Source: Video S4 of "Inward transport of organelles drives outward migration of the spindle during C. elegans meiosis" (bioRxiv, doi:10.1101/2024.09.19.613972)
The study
The authors film oocytes and newly fertilised meiotic embryos inside living, anaesthetised C. elegans hermaphrodites, and test how kinesin-1 and the organelles it carries relate to the position of the meiosis I spindle.

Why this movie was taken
It is a single-construct control. The worm is unc-116(g-null): it lacks kinesin-1 heavy chain in the germline, while a transgene silenced in the germline supplies it in somatic cells. It expresses K420::mKate::iLID, kinesin motor domains without the cargo-binding tail; the organelle-bound partner (SSPB) that iLID would bind is absent. One grayscale panel shows three markers together: K420::mKate::iLID, mKate::tubulin (spindle) and mCherry::PH (plasma membrane), so they cannot be told apart by colour. Single-focal-plane spinning disk imaging in utero, meiosis I; focus was adjusted by hand. The printed clock runs from 00:00 to 27:00 (min:s), about 5 s per frame. Scale bar 10 µm.

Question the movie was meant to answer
Where is the spindle relative to the cortex during meiosis I when only these unattached motor domains are present, and does its position change over time?

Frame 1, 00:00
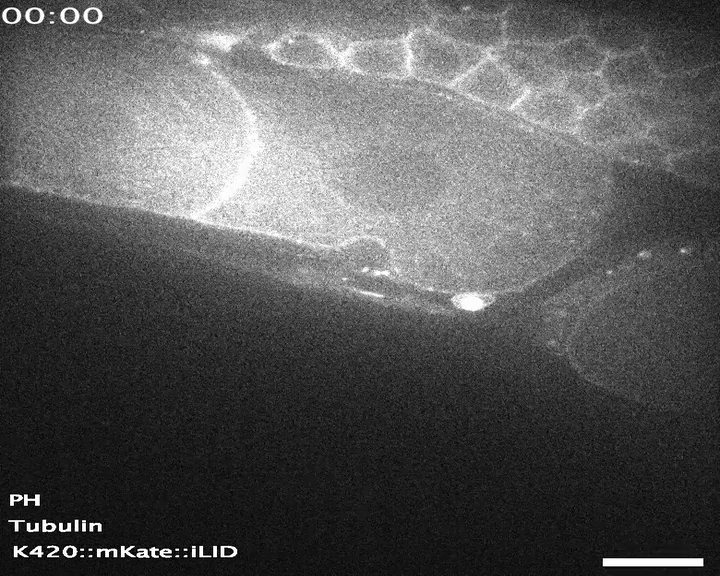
The system is the C. elegans oviduct, where oocytes mature in single file, are ovulated into the spermatheca and fertilised there, and then complete meiosis in the uterus. The oocyte has no centrosomes, so acentrosomal pathways assemble its spindle after the nuclear envelope breaks down. The spindle must sit at the cortex so that anaphase expels half the chromosomes into a tiny polar body and the egg keeps its cytoplasm. In other work, kinesin-1 hauls organelles inward along microtubules, and this appears to drive the spindle outward indirectly (PMC12475937). Here the germline has only motor domains that can bind and walk on microtubules but have no cargo tail or organelle anchor, so the control asks whether motor activity alone can position the spindle.

The central cell is probably the most mature oocyte, not yet ovulated: PH-marked membrane separates it from the next oocyte, and the smaller germ cells of the gonad form a honeycomb alongside. Its nucleus is still closed: a round zone well inside the cytoplasm holds about 10% less tubulin/K420 signal than its surroundings, as expected while the envelope keeps these proteins out. It lies away from the cortex, and no spindle has formed. The brightest compact body lies at or outside the oocyte's edge and is probably somatic tissue or sperm, not a spindle.

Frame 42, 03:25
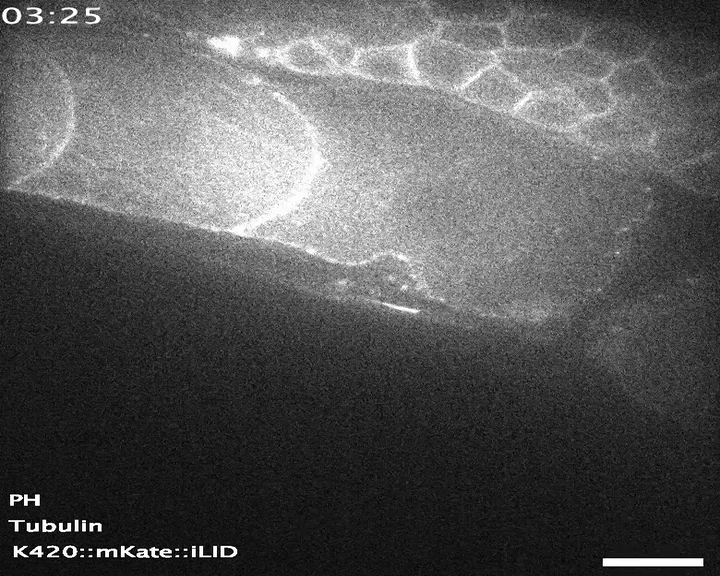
The oocyte row is creeping proximally, toward the spermatheca. The PH-marked boundary behind the leading oocyte advances about 6 µm, and the nucleus inside travels a similar distance, while the front edge moves the same way but somewhat less. This goes beyond the drift of the neighbouring germ cells, although refocusing may exaggerate it. Contractile sheath cells around the oocytes probably drive the advance, as they do in other work before ovulation. Another membrane comes into view behind the second oocyte, which supports the single-file reading.

The leading oocyte has not entered meiotic division yet. Its round nucleus remains distinct at 03:25, with tubulin/K420 signal still about 10% below the cytoplasm, the same deficit as at the start. The envelope is therefore still a barrier and no spindle could be expected. The nucleus stays deep in the cell, which fits other work in which oocytes lacking kinesin-1 fail to bring it toward the cortex. The brightest body at the oocyte's edge fades after about 01:30, most likely leaving focus.

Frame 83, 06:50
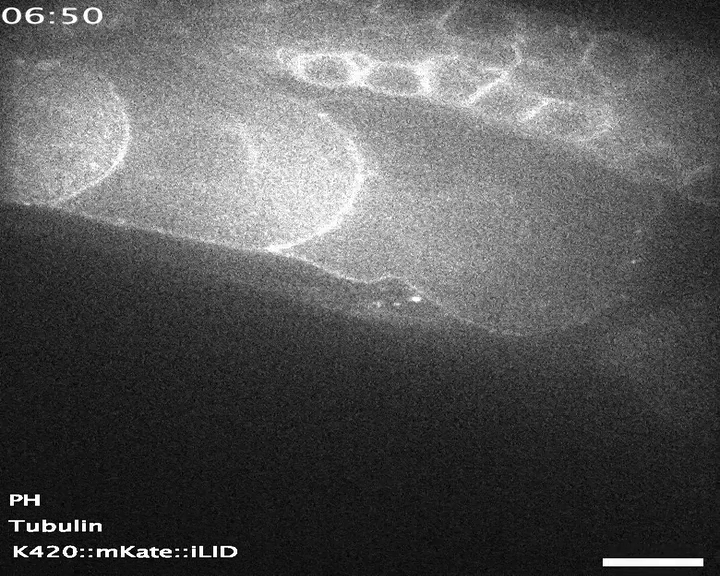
The leading oocyte's nuclear envelope appears to be opening at the end of this interval, the step that starts meiotic spindle assembly. Once the plane shifts between 05:20 and 05:30, the nucleus shows as a circle about 11 µm across with a brighter rim, probably microtubules or K420 gathered at the envelope. Its centre is about 11 µm from the nearest PH-marked membrane, deep in the cell. The interior is still dimmer than the cytoplasm at 06:15. It then fills without another visible plane change and matches the cytoplasm by about 06:45, while the rim fades. Leakage of tubulin and K420 through a failing envelope is the best explanation, because the second oocyte's nucleus stays dark meanwhile.

The row is still inching toward the spermatheca, with the boundary behind the leading oocyte a few micrometres further forward, probably pushed by sheath contraction. The oocyte's front does not advance in step, so the cell looks shorter with a rounder front-lower contour. This could be the start of maturation rounding, though the plane shift may contribute.

In the second oocyte a faint arc caps the front side of its dark, intact nucleus, so it is probably perinuclear microtubules or envelope.

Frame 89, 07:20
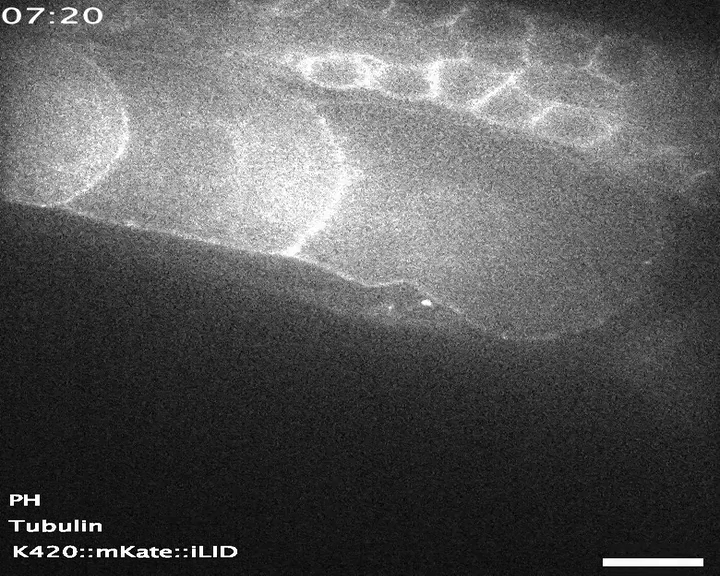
The leading oocyte's nuclear region is filling with tubulin and K420, as expected just after envelope breakdown. It passes from matching the cytoplasm at 06:45–06:50 to about 5% brighter by 07:20, while the second oocyte's nucleus stays dark. Simple mixing would only equalise the signal; in other work soluble tubulin becomes concentrated about 1.2-fold in the former nuclear space, which may favour spindle assembly there (PMC11222656). The brightening zone lies deep in the cytoplasm and contains no resolved spindle yet.

The second oocyte also stops bulging so deeply into the leading one. Their shared PH-marked boundary stays strongly curved through 07:15, then by 07:20 it has flattened, and its apex lies about 1 µm further back while the germ cells have not moved. Its lower end does not retreat, so the interface has changed shape rather than the whole row moving back. Rising cortical tension in the leading oocyte or a shift in sheath contraction could flatten it, and because this is a single 5 s step, a small plane change could account for part of it.

The arc inside the second oocyte is the bright front edge of its darker, intact nucleus.

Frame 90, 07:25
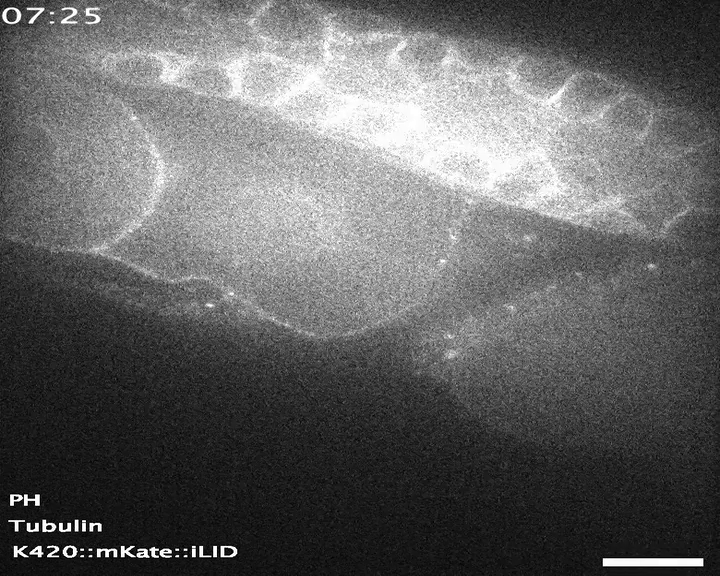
The oviduct itself barely changes in these five seconds. Germ cells, oocytes and the notch beneath the leading oocyte shift together because the field was re-centred, so this is not ovulation. Relative to the germ cells, the second oocyte's PH-marked front sits about 1 µm further forward and bulges slightly more. The flattening at 07:20 was therefore probably fleeting or partly a focus effect, which weakens it as evidence of rising cortical tension.

The leading oocyte's whole rounded front is now visible, facing a darker space with scattered bright puncta and then a large, dim, rounded body. The space is probably the proximal gonad's exit or the spermatheca, with sperm or somatic granules as candidates for the puncta. The body beyond could be an earlier embryo in the uterus.

The second oocyte keeps its darker nucleus. In the leading oocyte the former nuclear region is now a diffuse haze, about 10% brighter than the surrounding cytoplasm. It continues the filling seen before the field moved, so it is probably tubulin and K420 accumulating where the envelope broke down. No spindle is resolved within it, and it lies deep in the cell.

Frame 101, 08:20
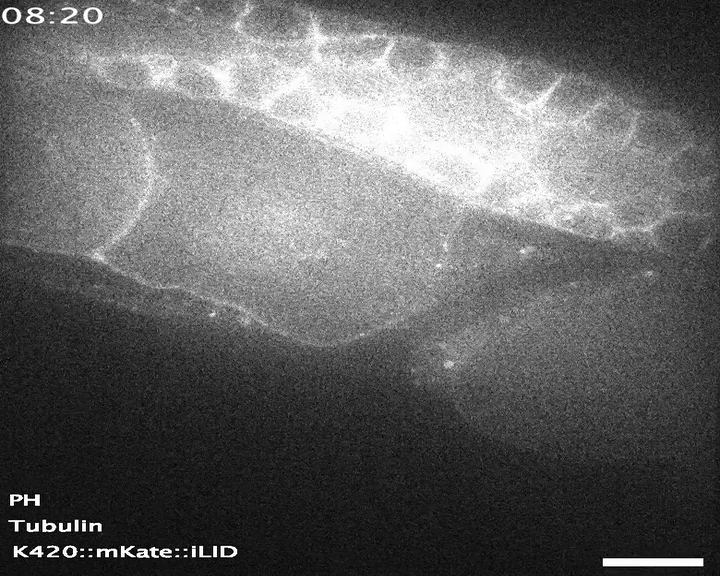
The leading oocyte remains unovulated, and its former nuclear region keeps gaining tubulin and K420, with the first hint of a spindle assembling there. The central haze rises from about 10% brighter than the cytoplasm at 07:25 to roughly 15% at 08:20. In other work, tubulin concentrates in the nuclear space during envelope breakdown and then forms a microtubule cage (PMC11222656), so this is probably the same step, taking place deep in the cell. At 08:20 a short, faint streak lies at the lower edge of the haze. It could be microtubules of the forming spindle, carrying tubulin and perhaps K420, but the germ-cell outlines shift in the same step and a single noisy frame does not establish a spindle. The streak lies roughly 13 µm from the nearest PH-marked membrane, allowing for the image being stretched along the oocyte row.

The membrane notch beneath this oocyte smooths out, mostly after 07:50, while the shared boundary with the second oocyte barely moves relative to the germ cells. Sheath relaxation or cortical tension could smooth it, though a plane change may contribute. If the streak persists, it would place the spindle well away from the cortex.

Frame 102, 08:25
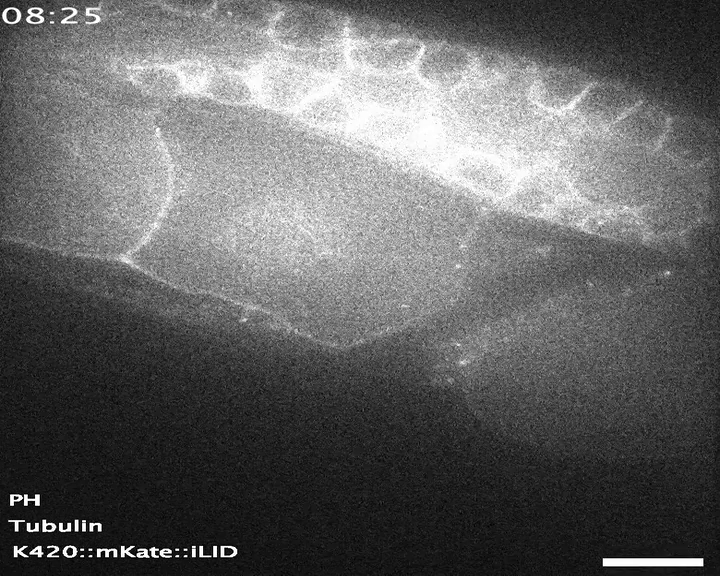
The leading oocyte stays in the gonad while the tissues around it slide slightly. Germ cells move about 3 µm across the field, but both PH-marked ends of this oocyte and the large body beyond move only about 2 µm. The oocyte therefore shifts roughly 1 µm back relative to the germ cells without shortening, more likely from body or sheath movement, perhaps with a small focus change, than from ovulation. Its lower membrane is straighter, the last of the notch is gone, and its lowest bend looks sharper, consistent with changing sheath tension.

The candidate streak does not persist cleanly. A faint patch remains near the same place, and a short oblique line appears above it within the haze; both lie more than 10 µm from the nearest membrane. They could be sparse microtubules of an assembling spindle, but they are barely above noise and do not form a bipolar shape. Central assembly remains a guess, and K420's effect on spindle position is unresolved.

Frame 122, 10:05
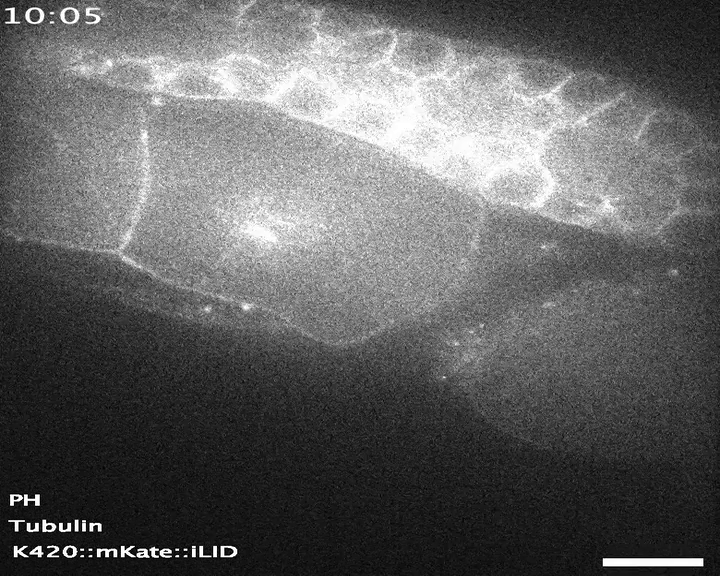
The leading oocyte is now assembling its meiosis I spindle, and it is doing so deep in the cytoplasm. At 08:40–09:00 fine oblique filaments run through the central haze. By 09:15 they outline a round cage about 8 µm across, brightest on its lower rear side. By 09:50 the signal is a compact patch, and by 10:05 a bright bar about 4–5 µm long. In other work, acentrosomal microtubules first form a cage in the space of the dismantling nucleus, then consolidate around the chromosomes (PMC11222656). This sequence fits that, though part of the apparent condensation could come from focus.

The bar is about 11 µm from the nearest PH-marked membrane. The streaks at 08:20–08:25 were therefore probably the first spindle microtubules. The cage forms where the nucleus broke down, so tail-less K420 has not prevented this non-cortical start, consistent with earlier failure to bring the nucleus outward; later movement remains untested.

The oocyte is still unovulated. Its rear boundary repeatedly curves and flattens, so the 07:20 flattening was probably sheath movement or focus rather than lasting cortical tension.

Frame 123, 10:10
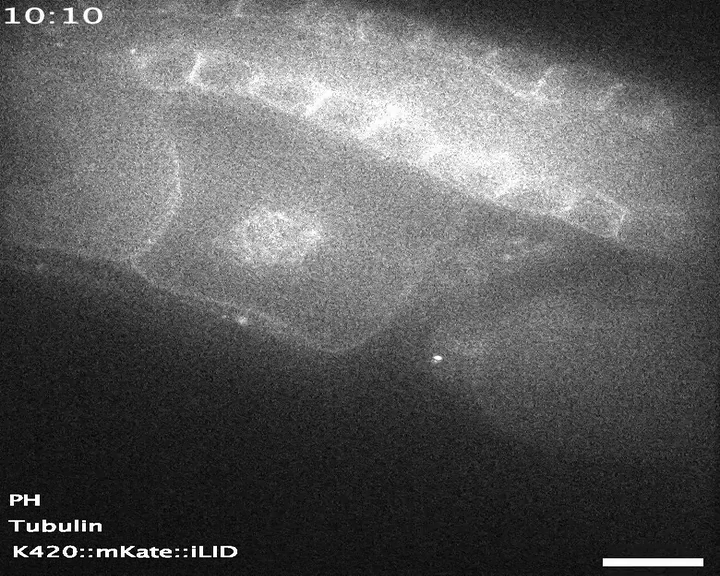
The leading oocyte still has a broad, immature spindle deep in its cytoplasm. The bar seen at 10:05 is replaced within 5 s by a speckled, nearly round body about 9 µm across, with a patchy brighter rim and a dense spot on its front side. The germ-cell outlines change wholesale in the same step and the second oocyte's PH-marked front bulges further forward, so a new plane is being imaged. A real collapse and re-expansion this fast is unlikely. The body fits the acentrosomal microtubule cage known from other work, filling almost the same space as the nucleus did, although unpolymerised tubulin and K420 probably add to its haze. My reading of the bar as consolidation was therefore premature; it was probably a dense part of the cage.

The cage's centre lies about 11 µm, and its edge about 6 µm, from the nearest membrane in this plane, so the non-cortical position holds in both views. The oocyte looks shorter, but that is probably also focus, and it has not been ovulated.

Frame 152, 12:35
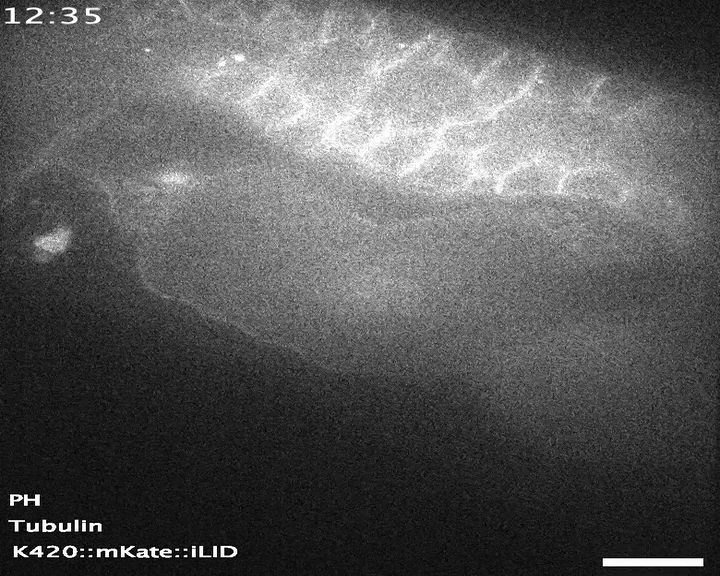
The leading oocyte is separating from the second, and ovulation has probably begun. Their PH-marked boundary flattens by 11:00. By 11:15–11:20 dark gaps pinch in from both sides, leaving a folded bridge of signal between the two cells; the lower gap rounds into a closed pocket by 12:10. By 12:35 a broader dark space lies behind the leading oocyte, whose front can no longer be traced. In other work, sheath contractions pull the distal spermatheca over the oocyte, and its neck closes behind. Unlabelled somatic tissue closing like a ring between the oocytes would fit, though a plane change exaggerates the final step. The compact bright bodies nearby are probably sperm or somatic material.

Meanwhile the spindle cage slims slightly by 11:00, and internal filaments sharpen at 11:45–12:10, consistent with microtubules organising into bundles. Its centre remains roughly 13 µm from the nearest membrane at 12:10, so K420 has not produced a cortical position before or during this separation. At 12:35 only central haze remains, probably the defocused spindle.

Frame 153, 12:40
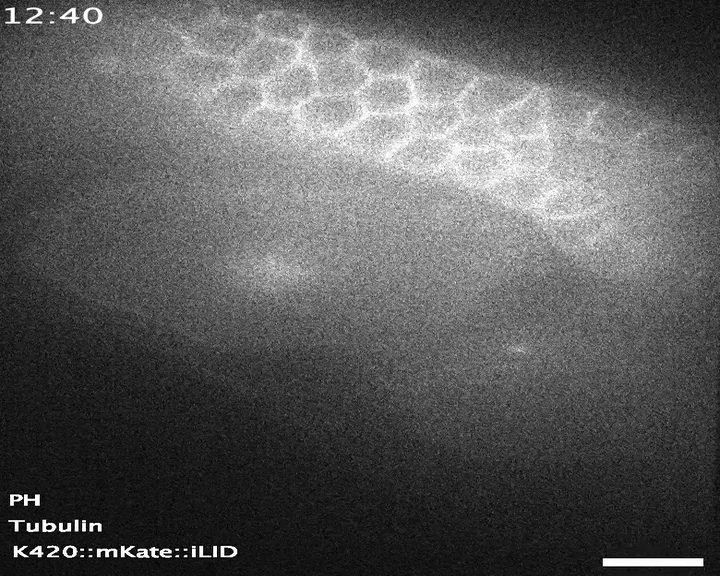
The leading oocyte probably still holds its spindle deep in the cytoplasm. The tubulin/K420 haze left at 12:35 is now a brighter, more compact patch. It has no sharp rim, filaments or clear poles, so it fits a defocused microtubule cage or early spindle better than a finished bipolar one. It lies roughly 10 µm inside the oocyte's hazy lower margin, although no crisp PH-marked membrane is in focus to measure from.

The patch sits about 10 µm further distally in the field, but the oocyte's margin, the dark space behind it and the germline border shift broadly the same way. The germ cells also switch to a new honeycomb pattern. This looks like refocusing with a shift of the whole tissue, not spindle transport, and ovulation progress cannot be judged. The bodies near the oocyte's front disappear, probably by leaving the plane. K420 still shows no sign of bringing the spindle to the cortex.

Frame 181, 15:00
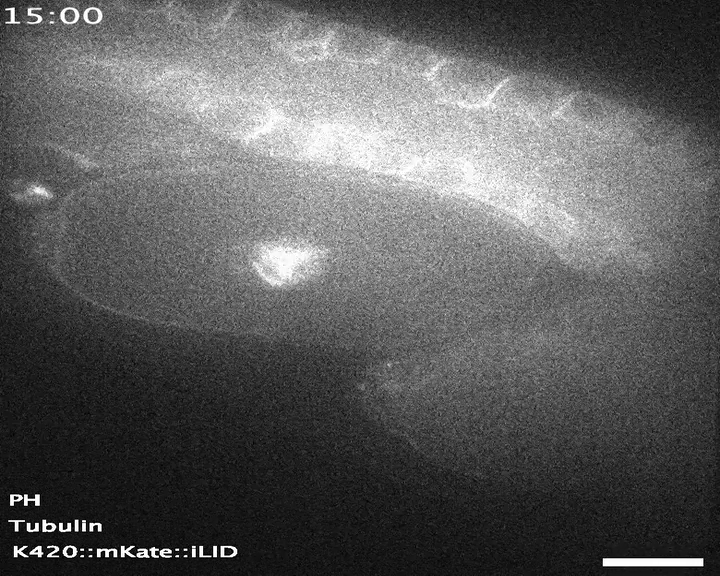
The leading oocyte is consolidating its acentrosomal spindle without moving it to the cortex. As focus returns by 13:25, the 12:40 haze proves to be a microtubule cage about 7–8 µm long, with filaments around a dimmer interior. From 13:50 it shortens and brightens, becoming by 14:35–15:00 a dense, roughly triangular mass about 6 µm across with more than one arm. The PH outline stays comparatively steady meanwhile, so this is probably real bundling and drawing together of microtubules around the chromosomes. In other work a multipolar stage precedes bipolarity; no clear pair of poles has formed here.

The spindle is close to the middle of the cell. Its centre is about 11–12 µm from the nearest lateral PH-marked membrane and 23 µm from the oocyte's rounded rear end, and it keeps nearly that distance, so it drifts with the cell. Motor activity without organelle linkage has produced no visible outward transport in this plane.

The oocyte is now a smooth, nearly complete oval about 50 µm long and roughly 26 µm wide, consistent with separation from its neighbour. Whether it has entered the spermatheca remains uncertain.

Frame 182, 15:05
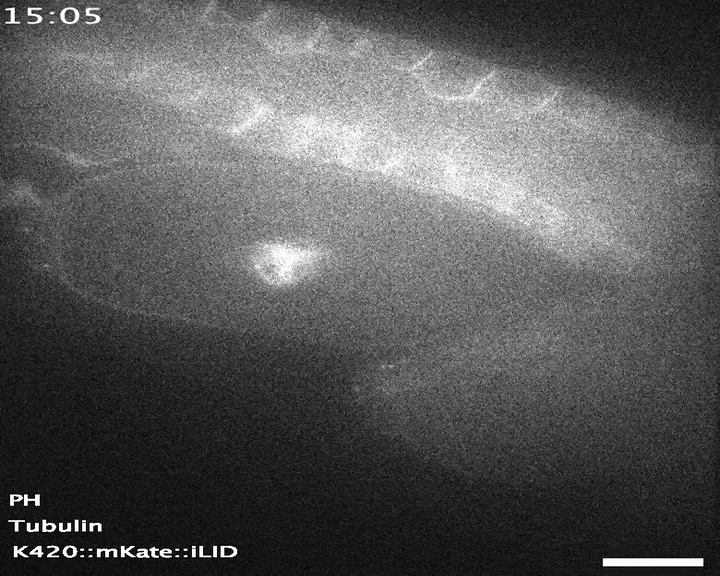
The meiotic spindle holds its central position over these five seconds, with no sign of transport toward the cortex. The tubulin/K420 mass keeps its roughly triangular outline, about 6 µm across, and stays in place relative to the oocyte's rounded end. Its signal dims slightly and a darker patch shows more clearly between its arms, so microtubules are probably still unevenly bundled, without two clear poles. The nearest lateral PH-marked membrane sits up to 1 µm closer, but that membrane is also fainter and the bright body beside the oocyte's end has nearly faded. A small plane change therefore explains this better than spindle movement.

The neighbouring germ cells slide about 1.5 µm past the spindle and the oocyte's rounded end. Body or sheath movement probably shifts the gonad arm against this oocyte, though refocusing may contribute. It is not evidence that the oocyte has entered the spermatheca.

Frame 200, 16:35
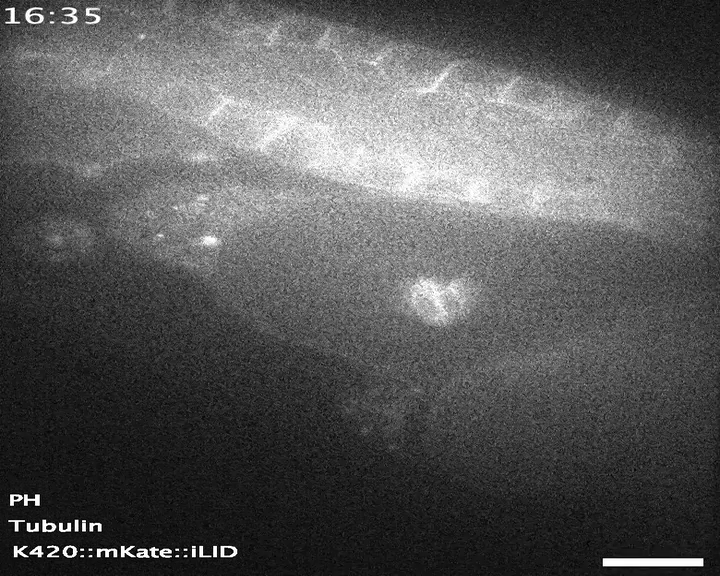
The leading oocyte is being pushed proximally, most likely from the spermatheca into the uterus, and it carries its spindle along. Movement is slow until 15:35, then the rounded rear end advances to about 15 µm from its starting point by 16:35 while the germ cells shift about 3 µm the other way. Its rear narrows, and puncta-rich tissue, probably the spermatheca with sperm or somatic granules, fills the space behind it. In other work the contracting spermatheca expels the egg through its valve, so fertilisation has probably occurred, though it is not visible here. This supports the earlier suggestion of ovulation.

The spindle stays about 22 µm from the rear end and about 11 µm from the nearest lateral margin, so it moves with the cytoplasm rather than toward the cortex. K420 still produces no outward transport. The 6 µm tubulin/K420 mass now shows bright bundles around two darker pockets, possibly chromosomes or gaps between microtubules; a turn or focus change could reveal them. Two clear poles are still absent.

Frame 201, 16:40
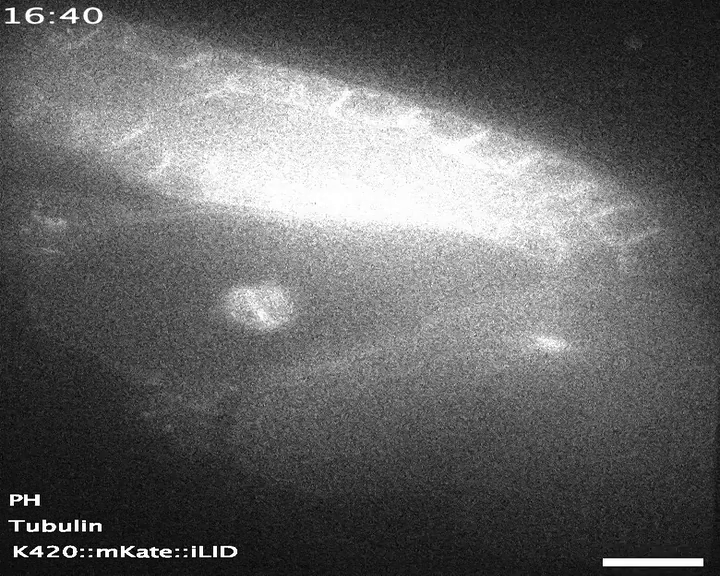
The newly ovulated oocyte probably holds its position here, with its spindle still deep in the cytoplasm. The spindle jumps about 17 µm across the field in 5 s, but the cell's lower margin and its cleft with the neighbouring body shift by a similar amount. The field was re-centred, so this is neither spindle transport nor another expulsive step. The spindle remains about 10 µm from the boundary with the neighbouring body and further from the other margins, and K420 motor domains without cargo still show no outward pull.

The tubulin/K420 mass is now a rounder oval, about 7 by 5–6 µm, crossed by an oblique bright bundle that was already present between the darker pockets at 16:35. The germ-cell pattern also changes, so a new optical section probably explains the rounder shape, and two focused poles are still absent.

A compact streak about 4 µm long appears some 29 µm away, near the margin of the next body, an area previously outside the field. It could be an older embryo's spindle or polar-body material, or sperm or somatic material; it should not be read as this oocyte's spindle reaching its cortex.

